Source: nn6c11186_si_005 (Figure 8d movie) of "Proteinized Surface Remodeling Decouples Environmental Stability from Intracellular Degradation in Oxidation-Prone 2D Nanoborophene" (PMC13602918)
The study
The authors coat nanosheets of borophene, a thin form of boron that oxidises easily, with human serum albumin to make "proteinized borophene" (PBPH). They compare it with bare borophene in solution and in cultured A549 human lung cancer cells.

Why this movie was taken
To follow PBPH and live, unfixed, label-free cells by holotomography, which maps refractive index (RI) in 3D. Left: grey RI slices labelled XY, YZ and XZ (scale bars 10, 25 and 25 µm in the frames shown). Right: a colour-coded 3D rendering. In a related figure green is PBPH and purple is cellular structures; the same code is assumed here. Colours are assigned from RI, not from a fluorescent marker, and untreated A549 cells also contain high-RI lipid droplets. The caption calls it a 16 h timelapse; no clock is visible in the frames shown, and the frame interval, dose and delay after adding PBPH are not given. View and zoom may change.

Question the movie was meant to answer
How do the cells and the PBPH particles behave relative to each other over time, and where is the material found?

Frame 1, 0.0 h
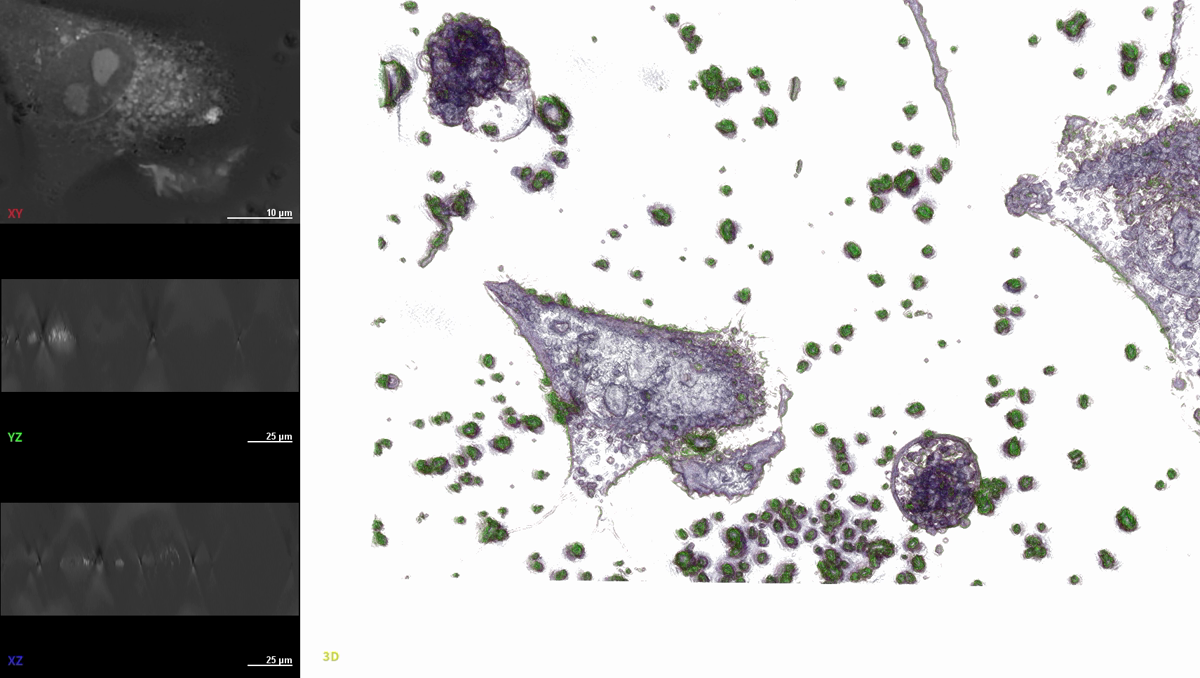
A549 cells are adherent lung cancer cells that crawl by extending the membrane at the front and retracting the rear. They also take up material by endocytosis, generally passing it to endosomes and lysosomes near the nucleus. The experiment asks how such cells meet albumin-coated borophene: whether PBPH stays outside, sticks to the membrane or is carried in.

At the start, the central cell is spread and looks intact. Its nucleus holds two dense nucleoli, and high-RI granules crowd the cytoplasm to one side; these are probably largely lipid droplets and other organelles, so they cannot be read as ingested PBPH. One end tapers to a point and fine fibres fringe the other, suggesting a polarized cell, though its direction of travel is unknown. Another spread cell lies at the field edge. Two rounded bodies, one with a large clear bleb and one with dense contents drawn to one side of its envelope, are probably dying or dead cells; one frame cannot say when or why.

Most material classified as PBPH is extracellular, scattered as clumps between cells, with a crowded patch near the central cell. Some clumps touch its margin, consistent with adhesion, but the thin continuous rim may be an RI edge effect. Uptake is not established here.

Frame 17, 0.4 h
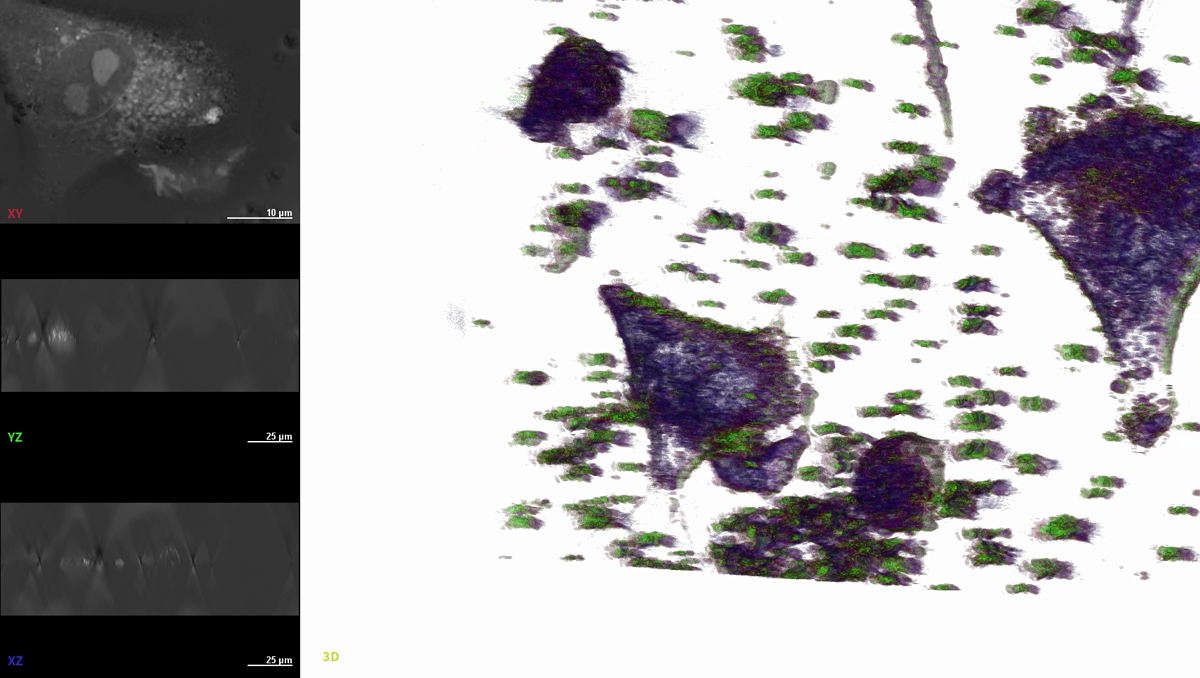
The cells show no detectable activity over this interval. Granules in a living A549 cell normally jostle and travel within minutes, yet the central cell's granules, nucleoli and outline are unchanged in the RI slices. This is therefore most likely one recorded volume being turned, and the labelled 0.4 h should not be read as elapsed culture time. The cell's apparent narrowing comes from the tilt, and the darkening of the living and rounded cells from the rendering, so neither is evidence of contraction, condensation or progressing death.

The tilt does test position. Clumps along the central cell's margin stay beside it, so they probably lie at a similar height, which fits adhesion to the membrane but does not show entry. Most PBPH still lies between cells. Free clumps now show both PBPH-coded and cell-coded parts, so the RI code does not cleanly separate material from cell, and their lengthening is probably depth blur. Uptake remains unresolved.

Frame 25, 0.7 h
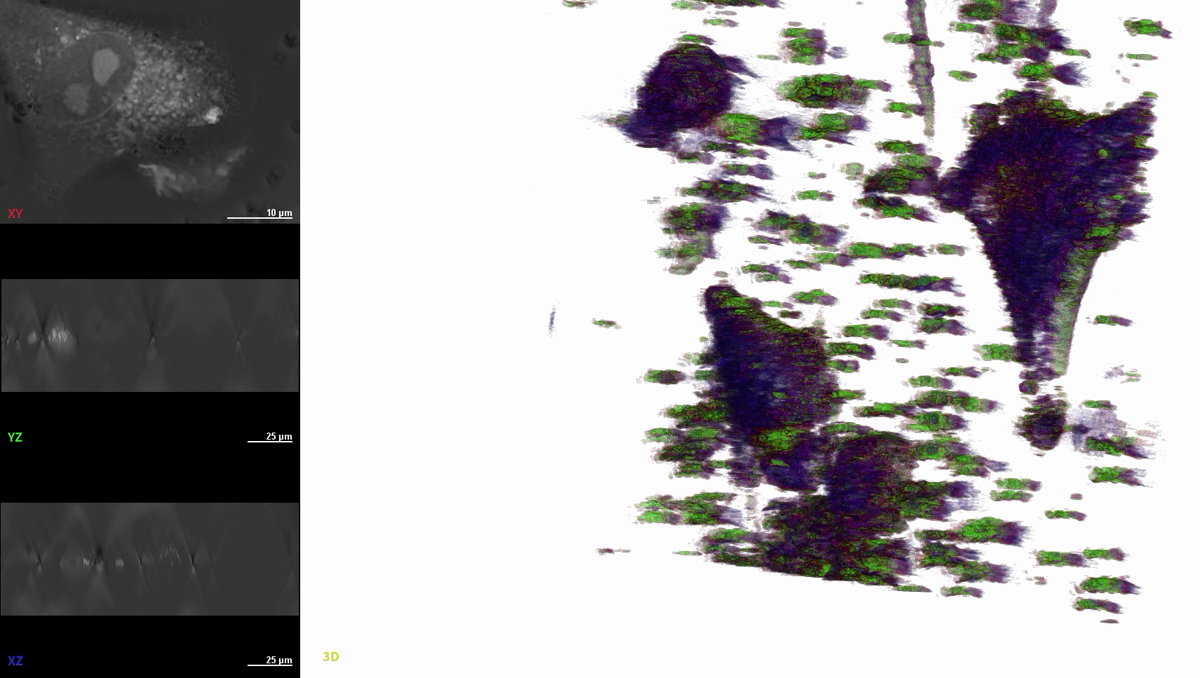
The cells again show no measurable activity: the granules, nucleoli and outline of the sliced cell have not changed, which strengthens the view that one recorded volume is being turned. The narrowing of both spread cells, their darkening, and the apparent approach of the rounded body to the crowded PBPH patch come from the viewing angle. They are not contraction, death or capture of particles.

The steeper view adds spatial information. PBPH clumps and cells close up together as the volume turns, so they probably lie near one level, as expected if clumps have settled onto the surface where the cells adhere. The second spread cell is now mostly in view: it tapers to a narrow process ending in beads and a larger knob, possibly a retracting tail shedding membrane, although fragmentation or attached aggregates could look similar. PBPH-coded signal lines one side of this process, consistent with adhesion or an RI edge effect. Most PBPH remains between cells, and signal overlapping cell bodies still cannot establish uptake.

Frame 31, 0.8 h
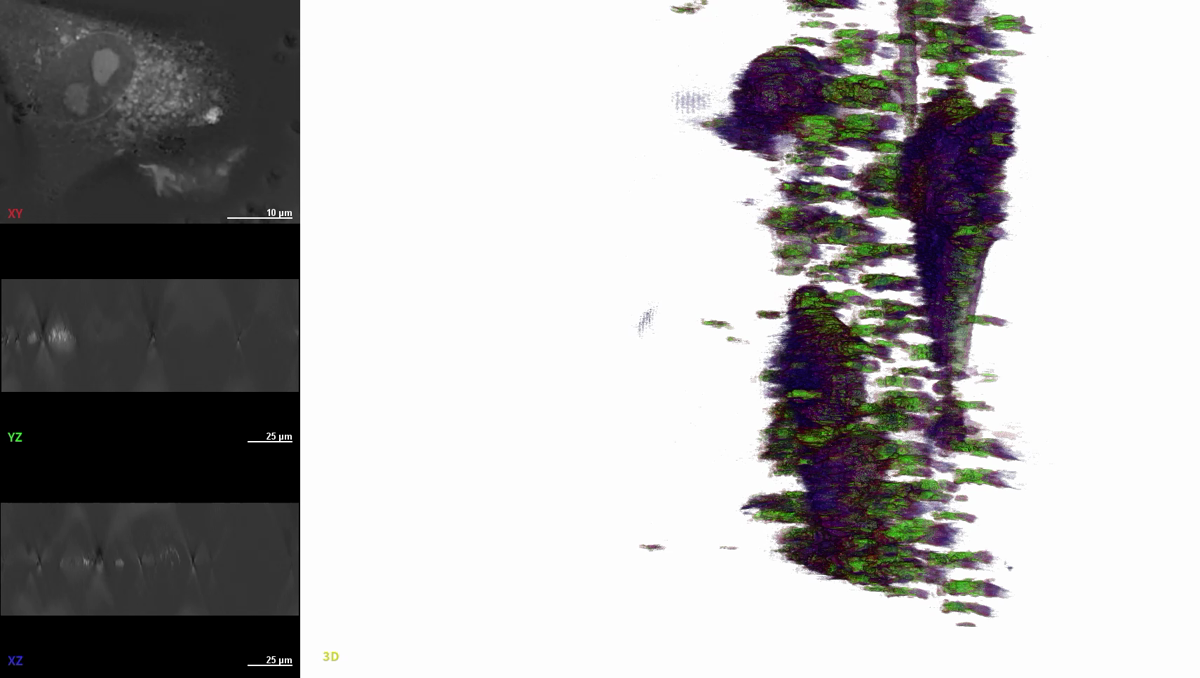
The living system still shows no measurable change: the sliced cell keeps the same nucleoli, granules and outline, so the cells' narrowing and the crowding of PBPH around them come from turning the same volume toward a side view, not from contraction or particle gathering.

This view strengthens the idea that cells and PBPH share one layer, because nearly all of both now fall into a narrow band. That fits clumps settled on the substrate or stuck to cells; the few isolated pieces outside could be floating debris or reconstruction artefacts. However, isolated clumps are stretched along depth nearly as far as the cells, so on, under and inside a cell cannot be told apart. PBPH-coded patches across the central cell may simply overlap it along the line of sight.

The strip along the second cell's tapering process stays smooth and continuous, unlike the separate clumps, so it is more likely a thin cell margin or RI edge than adherent PBPH, weakening the earlier adhesion reading.

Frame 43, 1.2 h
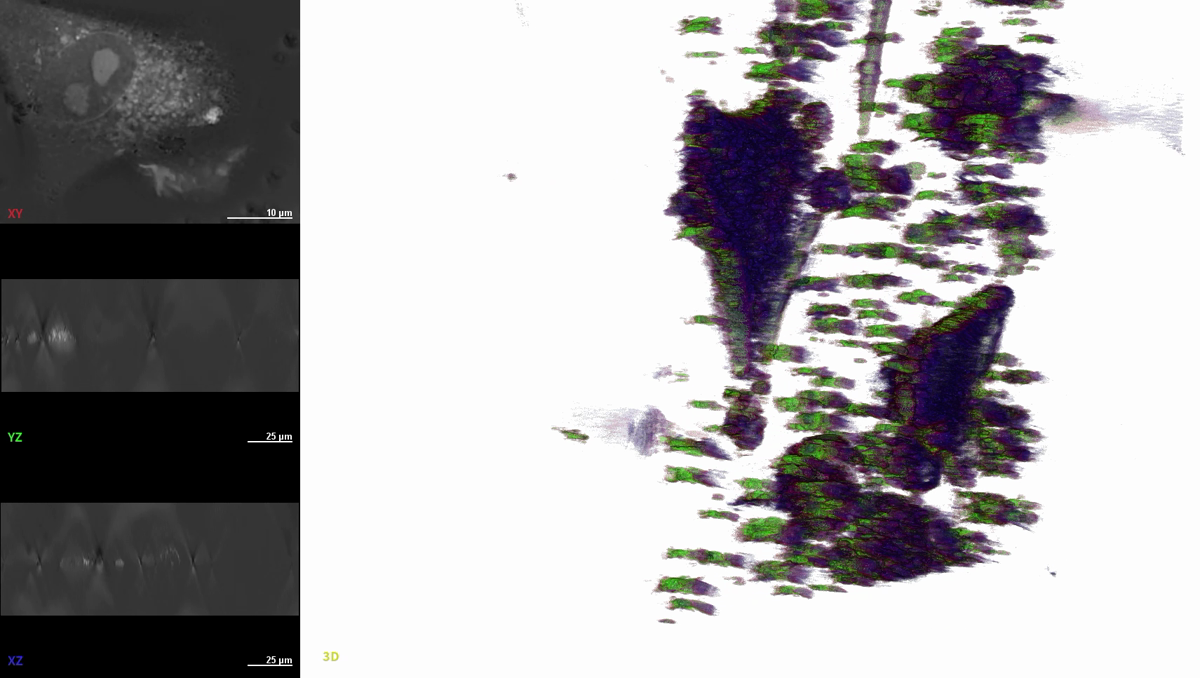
The cells show no detectable activity: the sliced cell's granules, nucleoli and outline are unchanged, so the same volume has simply turned through its edge and now shows its other face. The apparent merging and separation of cells and PBPH was overlap, not contact or release. Near edge-on, cells and nearly all clumps shared one narrow band, supporting a single settled layer.

From this face, the central cell's body is almost free of PBPH-coded signal, which remains mainly along its margin. The patches seen across it earlier therefore probably lay on or near the opposite face, or overlapped it, although the opaque rendering could hide material inside. Free clumps also tend to carry their PBPH-coded end toward the same side in depth, suggesting an axial reconstruction effect that could create a similar difference between cell faces. Uptake stays unresolved.

The second cell's process is bordered on both sides by smooth, thin strips, further favouring a flattened cell margin or RI edge over adherent PBPH.

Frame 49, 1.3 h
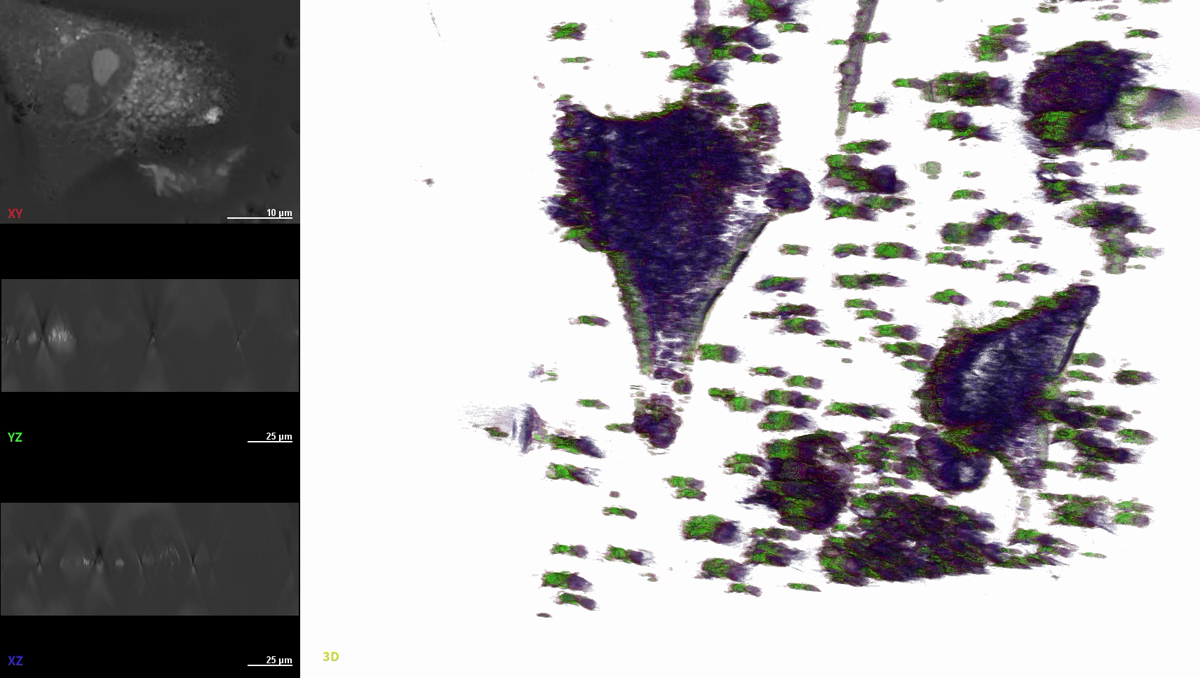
The cells still show no activity of their own: the sliced cell's granules, nucleoli and outline are unchanged, so the steady broadening of both spread cells and the spacing-out of PBPH come from the same volume opening toward its reverse face, not from spreading or particle release.

More of this face is now visible, and both spread cells have little PBPH-coded signal over their bodies, while many clumps lie clear of any cell. Most material is therefore extracellular, with some touching cell margins. Nearly every free clump still carries its PBPH-coded end on the same side, strengthening the case for an axial reconstruction effect. The bare cell faces thus cannot exclude uptake.

The strips beside the second cell's process do not widen as the cell does, and the left one narrows. This corrects my flattened-margin reading: they are more likely depth-stretched RI edges. The pale patch in the central cell may be its lower-RI nucleus, or simply a rendering gap.

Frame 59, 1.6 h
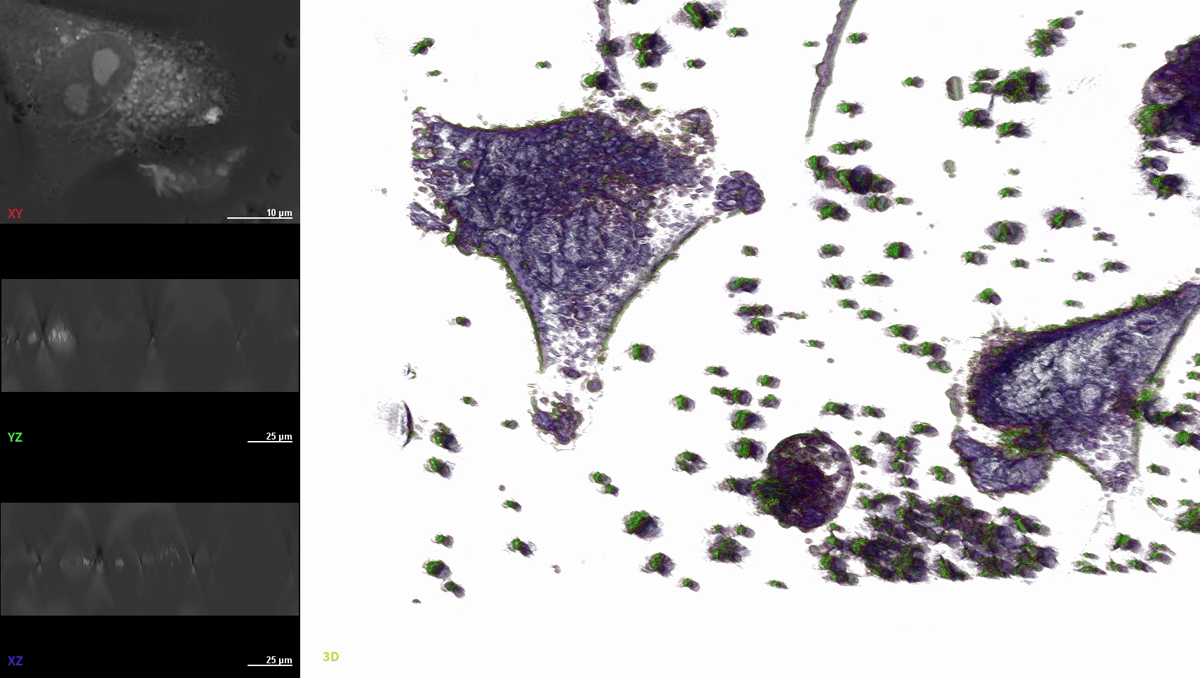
The cells again show no activity: the sliced cell's nucleoli, granules and outline are unchanged, so their broadening and lightening come from the same volume turning toward a face-on reverse view, with depth blur now along the line of sight.

This view resolves more anatomy. The second spread cell is packed with cell-coded granules, probably vesicles and lipid droplets, around a faint rounded contour that may be its nucleus. Its tapering process holds separate granules between continuous edges, so the gaps are probably low-RI cytoplasm left out of the rendering. The terminal knob is also a granule cluster, which favours a cell tip or shed fragment over adherent PBPH. The edge strips shrink to thin rims, supporting depth-stretched RI edges.

The crowded PBPH patch separates into many clumps, so it is a loose deposit rather than one solid aggregate. PBPH-coded signal in the central cell sits mainly at its margin and where the body meets a lower lobe, fitting surface contact, but uptake remains unresolved.

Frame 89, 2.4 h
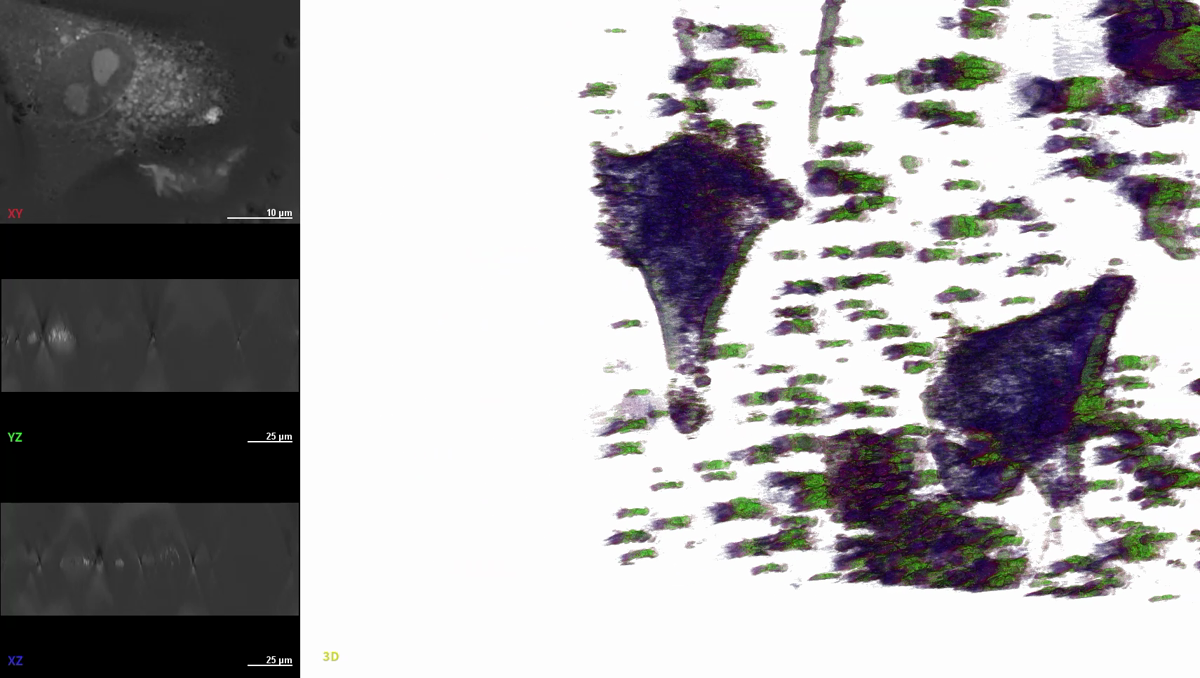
The cells still show no activity of their own: the sliced cell's granules, nucleoli and outline are unchanged. Both spread cells and the clumps were most sharply resolved as the volume passed face-on, before it tilted the other way. Their later narrowing, and the rounded body's merging with the PBPH patch, are projection effects.

Face-on, the second cell's rounded contour encloses coarse bodies, making a nucleus with nucleoli more likely. PBPH is compact and mostly extracellular, but a few small PBPH-coded spots lie within the second cell's outline, and one clump sits where the central cell's body meets its lower lobe. These could be adherent or ingested PBPH, or native structures given the same code. In the slice, PBPH clumps mostly read darker than the medium while granules and nucleoli read brighter, so low-RI vesicles would be better mimics than dense granules; their depth is unresolved.

Past face-on, the PBPH-coded end of nearly every free clump switches sides, as expected if it is fixed to one depth end. This strongly supports an axial reconstruction effect over particles with two distinct sides. The cell-edge strips widen again with tilt, fitting RI edges rather than a PBPH coat.

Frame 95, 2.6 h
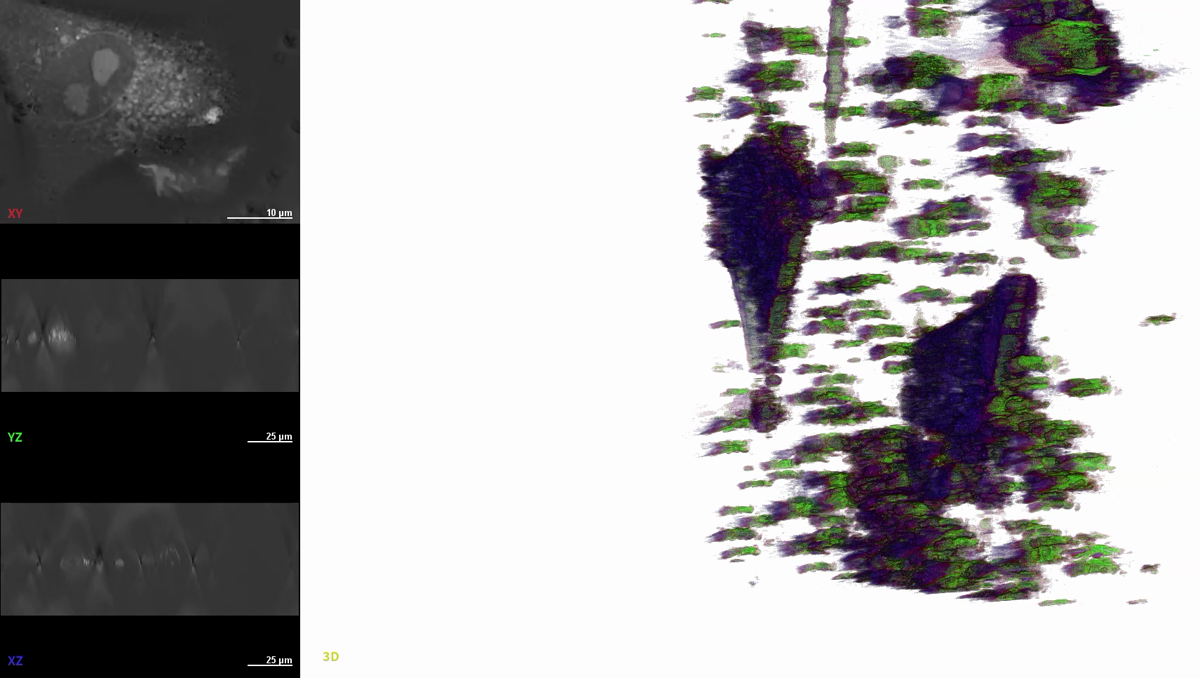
The cells still show no activity of their own. The sliced cell's nucleoli, granules and outline are unchanged, so the spread cells narrow and PBPH crowds around them because the same volume keeps turning toward side view.

The tilt exposes the central cell's straight margin as a widening PBPH-coded wall, bordered and crossed by cell-coded lines. Its continuous course along the edge again fits a depth-stretched RI boundary better than adherent particles. Coarser PBPH-coded signal at the base of this margin shifts outward instead of staying over the cell body. This fits material at the surface, but neighbouring clumps overlap it and the axial colour offset would push it the same way, so uptake remains unresolved.

The large rounded body now seems to hold a PBPH-coded core. In the opening face-on view, however, a separate PBPH clump, cut off by the edge of the recorded volume, lay just beyond this body. The tilt brings the two into line, so that clump overlapping the body is the simplest reading, and the view gives no evidence that a dying cell carries PBPH.

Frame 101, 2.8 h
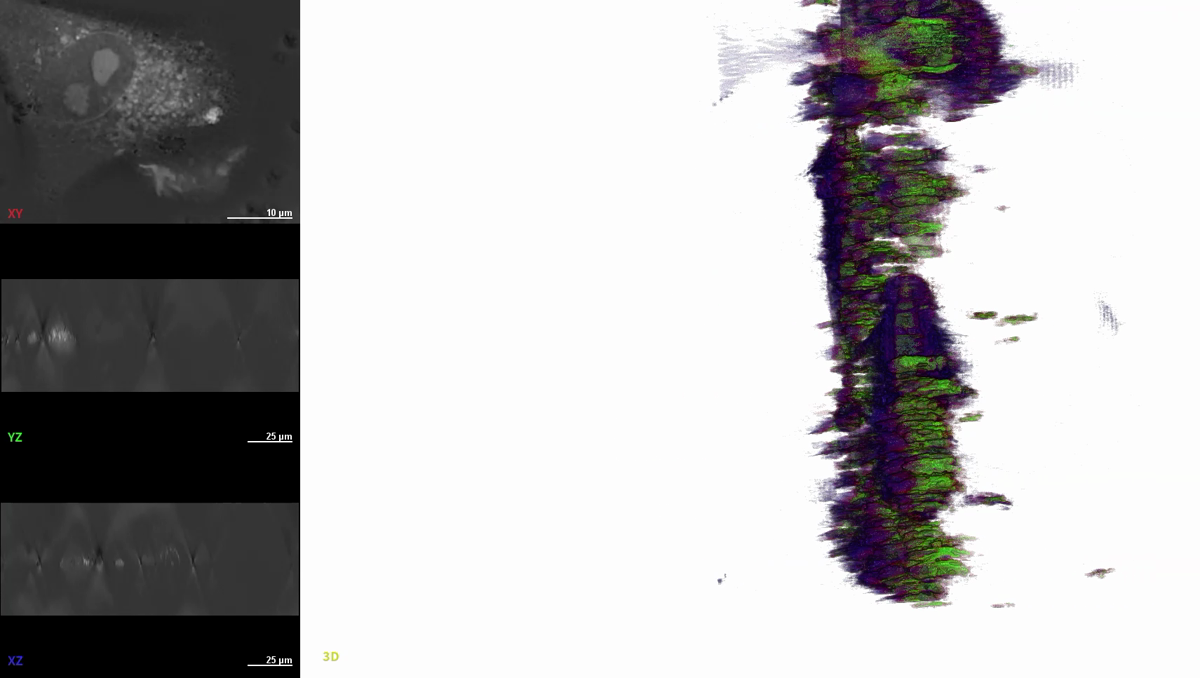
The cells again show no activity: the sliced cell's nucleoli, granules and outline are unchanged, and the spread cells and PBPH close into one band because the same volume is turning nearly edge-on, not because particles gather on cells.

The useful contrast is the large rounded body, which stays broader than this band. It probably stands taller than the spread cells, as expected of a cell that has lost most of its substrate attachment, although part of it is cut off and perspective may enlarge it. The PBPH-coded patch does not stay central as this body turns but slides across its face toward one side. That is how a neighbouring clump lying nearer the viewer would move, so enclosed contents or carried PBPH become unlikely.

The central cell's margin now faces the viewer as PBPH-coded panels framed by cell-coded lines, again favouring an RI boundary. A coarser clump crosses in front of its base, which fits material outside or against the membrane, but axial blur still prevents any test of uptake.

